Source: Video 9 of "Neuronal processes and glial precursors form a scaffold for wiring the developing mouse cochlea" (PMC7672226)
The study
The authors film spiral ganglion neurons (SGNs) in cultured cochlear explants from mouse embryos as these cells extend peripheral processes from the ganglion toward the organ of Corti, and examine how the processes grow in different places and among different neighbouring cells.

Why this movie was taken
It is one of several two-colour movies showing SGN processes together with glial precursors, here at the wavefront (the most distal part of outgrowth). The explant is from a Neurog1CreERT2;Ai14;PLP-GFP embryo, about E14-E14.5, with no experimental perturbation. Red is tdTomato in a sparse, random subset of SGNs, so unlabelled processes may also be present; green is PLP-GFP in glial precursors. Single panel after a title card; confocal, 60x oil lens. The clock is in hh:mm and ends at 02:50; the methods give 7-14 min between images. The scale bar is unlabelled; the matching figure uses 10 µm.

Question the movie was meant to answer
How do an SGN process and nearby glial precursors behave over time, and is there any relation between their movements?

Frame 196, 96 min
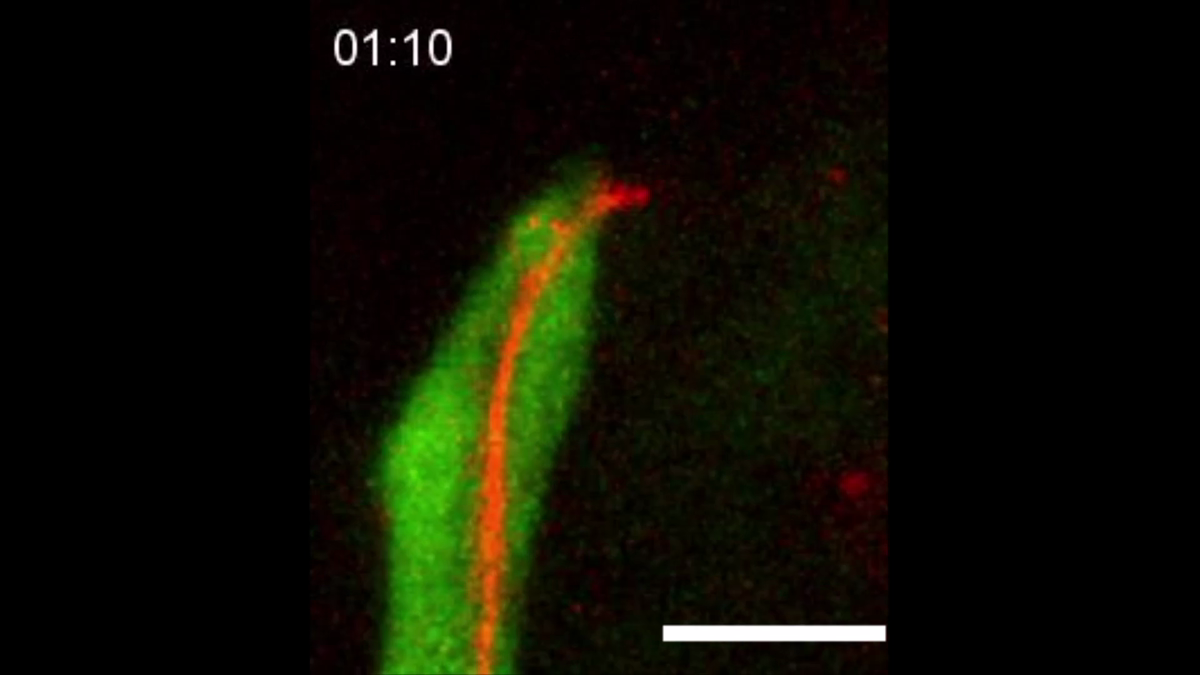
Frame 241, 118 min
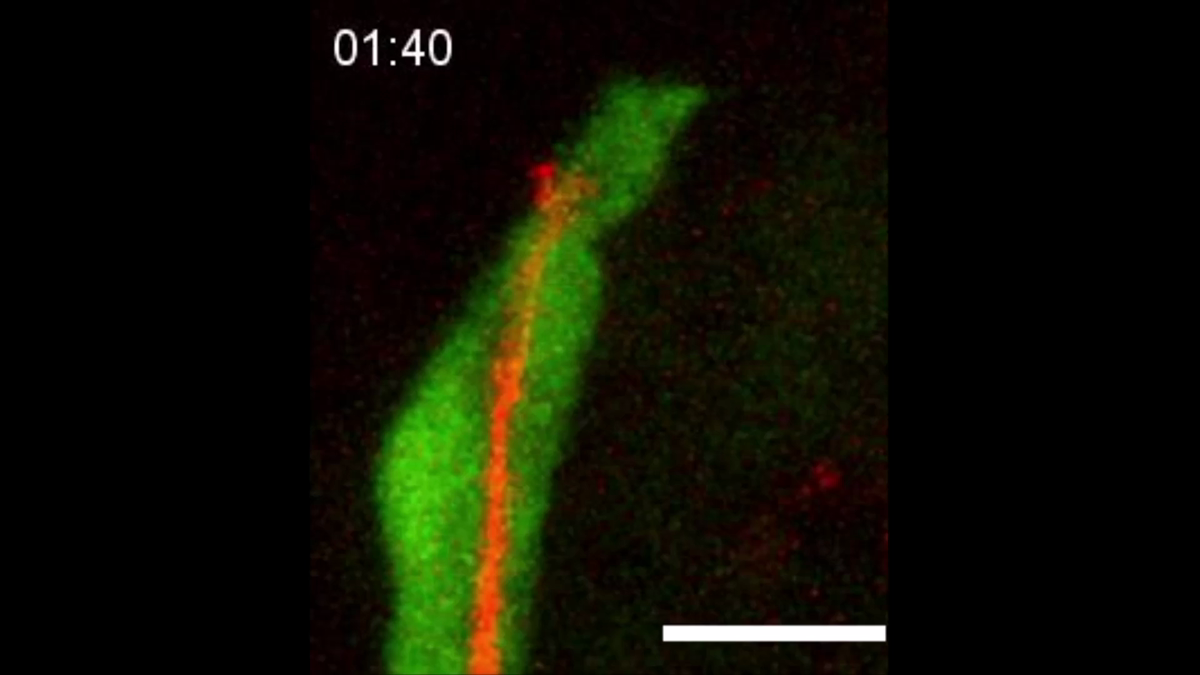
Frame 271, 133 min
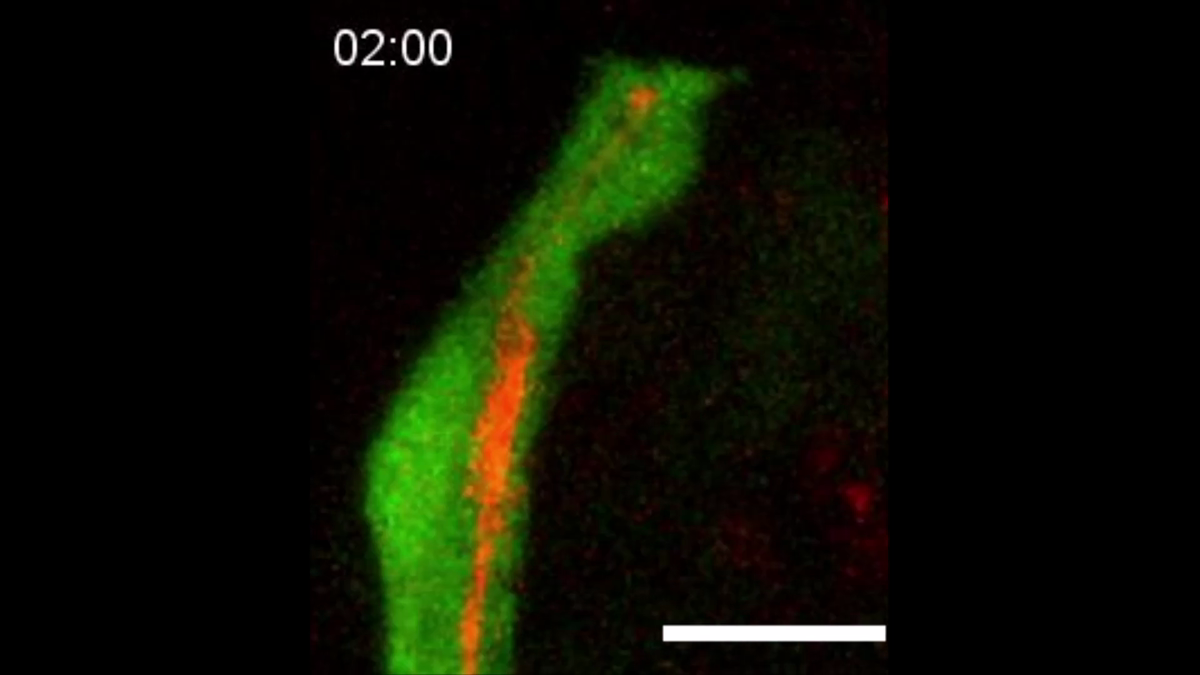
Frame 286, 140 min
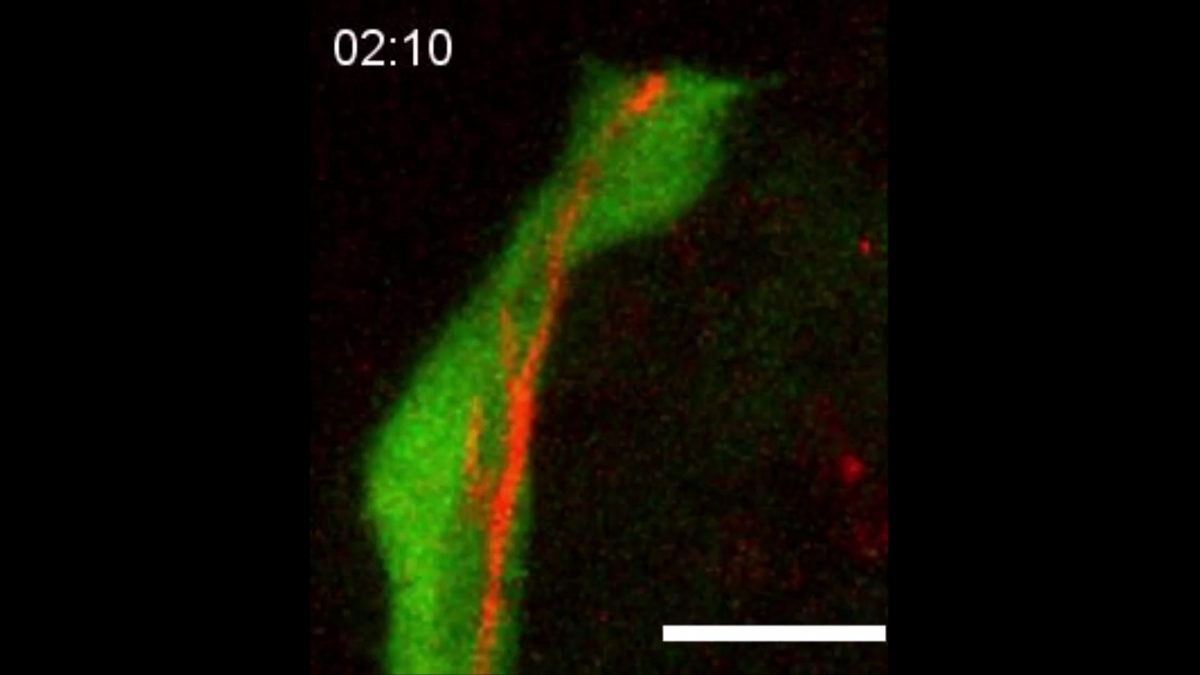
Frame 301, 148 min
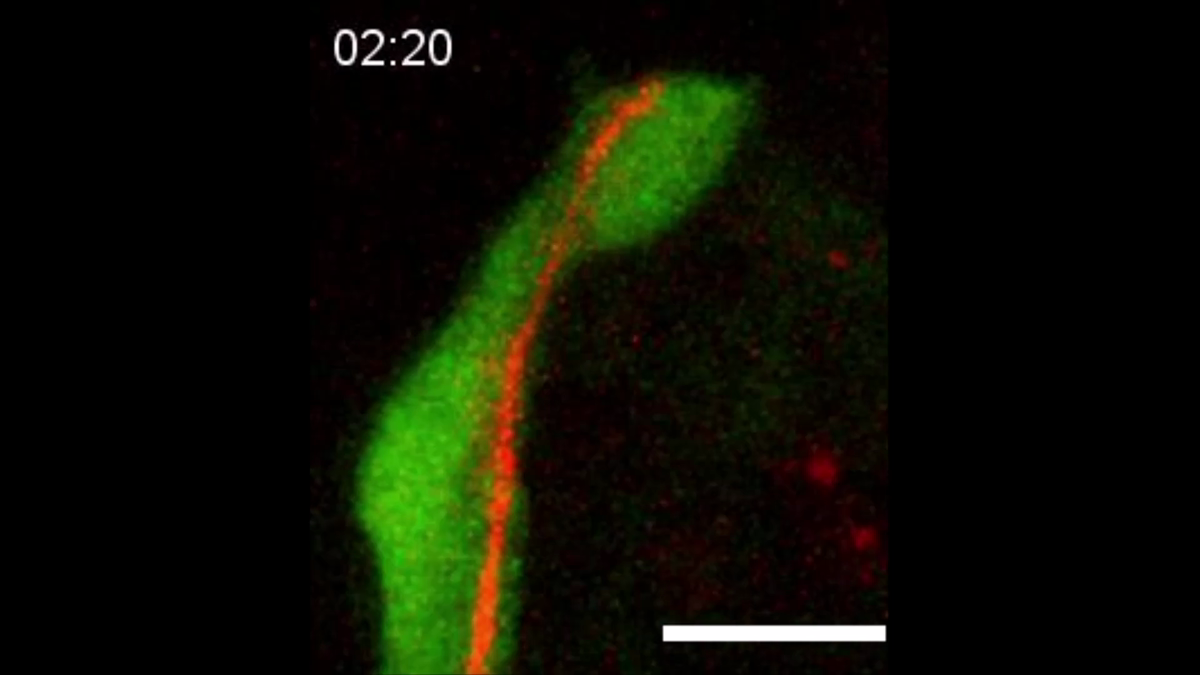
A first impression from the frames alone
Glia and neurite mostly advance in alternate turns rather than together. Seen: the neurite makes its first long reach (00:50) when the glial arm has stopped and begun to draw back. Glia re-extend (01:20-01:40) while the neurite is withdrawn and probing sideways. The neurite then gains about 5 µm (if the bar is 10 µm) by 01:50-02:00 while the glial edge gains only 1-2 µm. The bulky glial part moves by 02:10 while the neurite tip gains only about 1 µm. The notes describe the steps one by one, but not this near anti-phase pattern. Inference: each cell may use the other's stalled surface as its foothold, a two-cell inchworm; two independent intermittent movers could give the same sequence by chance. The final spike and branch (02:30-02:40) advance in shared intervals and do not fit.

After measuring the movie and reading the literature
No firm turn-taking between nerve tip and glia
In one film of embryonic mouse inner ear, a growing nerve fibre and the support cell beside it moved in opposite directions in 4 of 17 steps, exactly as often as chance predicts, so turn-taking is not shown, although a weak form of it could have been missed.

The movie shows one labelled neurite of a spiral ganglion neuron within or upon glial precursors at the front of outgrowth. The first reader proposed that the two advance in alternate turns, like a two-cell inchworm.

First, the limits. Turn-taking needs opposite steps to exceed chance, and to repeat in other pairs. The first test came out against it and the second found no stable repeat. Cause would need one cell perturbed and filming at about a minute; neither exists here.

The listed steps are real. In 18 genuine images the neurite gained 5.7 um at 0:40-0:50 while the glial edge drew back 1.1 um; from 1:10 to 1:40 the glia regained nearly 6 um while the neurite ended slightly behind; the neurite then gained 4.6 um against 1.0 um. But the same period contains a joint collapse at 1:00-1:10 and a joint advance at 1:20-1:30. The edges moved oppositely in 4 of 17 steps, together in 7, and with one nearly still in 6. Within 0:40-2:10 the counts are 3, 3 and 3 of 9. Shuffled steps give 4.0 of 17 and 2.7 of 9 opposite. Zero-lag correlation is positive in all 12 settings, but it falls to +0.06 without the joint collapse, so synchrony is not shown either.

Several measurements cut against a firm negative. One-sided advances outnumber joint ones in 9 of 12 settings. A realistic turn-taking pattern would be found in 89% of 17-step trials but 61% of 9-step trials, and a weak one in under half. In Movie 7, 4 of 36 overlapping settings gave nominally significant opposition, all at the lowest threshold and one sampling phase; the raw other phase was positive in 9 of 9. Movie 8 shows nothing significant. Movies 10 and 11 were only viewed.

The best reading is two touching edges that extend and retract in bursts, with some shared moves and too few steps to prove an order. The glial edge leads in 12 of 18 images and the neurite in 6. The paper's reading, neurite following glia, fits by eye, but the lag is not significant, and an assumed follower model fits poorly.

What remains is largely printed. Fig. 5e presents this film as glia extending, neurite following, glia retracting and extending, neurite following; the text says 'in tandem' and the discussion suggests reciprocity. Fig. 1i shows most neurites behind glia. Left as new is only the negative test. A glial withdrawal one step after neurite advance has the same sign in 2 of 3 movies, uncorrected, and is only a lead.

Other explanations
1) Neurite catching up with glia after a delay (the paper's reading), about 20%. For: glia forward at 0:20-0:40 then neurite at 0:50; glia at 1:20-1:40 then neurite at 1:50. Against: red-later r is only +0.30, not significant, where one assumed follower model gives about +0.62, with zero-lag -0.06 rather than the +0.33 observed; Movie 8 shows no lag. That model shows that a plain follower can yield one-only steps (8.9 of 17) without turn-taking.
2) Two-cell inchworm, about 7%. For: 3 of 9 opposite steps in the window; 4 of 36 Movie 7 settings. Against: chance-level counts, joint collapse, no stable repeat. A weak form is not excluded (power 22-45%).
3) Neurite passively carried by adherent glia, about 8%. For: joint 2:20-2:40 advance inside the glial spike. Against: 4 of 17 opposite steps.
4) Detection artefact as the main cause, about 5%: faint tip at 0:30 and 1:50, unlabelled neurites, projection, 10-min sampling.

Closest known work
PMC7672226 (source, opened): the nearest paper; same film, lead-and-follow, tandem growth, reciprocity suggested. Left as new: only a step-by-step test of turn-taking, with a negative result.
PMC7076157 (review, opened at passages): growth cones as passive partners on moving olfactory ensheathing cells; Schwann cell precursors usually follow axons. Same question of who leads; different cells, no alternation.
PMC6914761, PMC6362287, PMC4457030 (abstracts only): Schwann cells and axons in injury or axon-first entry; no turn-taking in the abstracts. Ten title/abstract searches at most, none returned axon-glia turn-taking.

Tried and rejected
First-pass Movie 8 values (+0.64, +0.67) were an error: clock digits joined the cell mask; repeated with the clock masked. Connected-only neurite tip rejected because the dim process breaks up. 'One advances v both advance' count dropped as threshold-dependent. My earlier confident catch-up explanation was lowered after a follower model fitted poorly. My earlier statement that strong alternation would have been seen holds only for a large plant; weak alternation could be missed. Movie 7 masks are fragmentary, and its 36 settings overlap and are not independent.

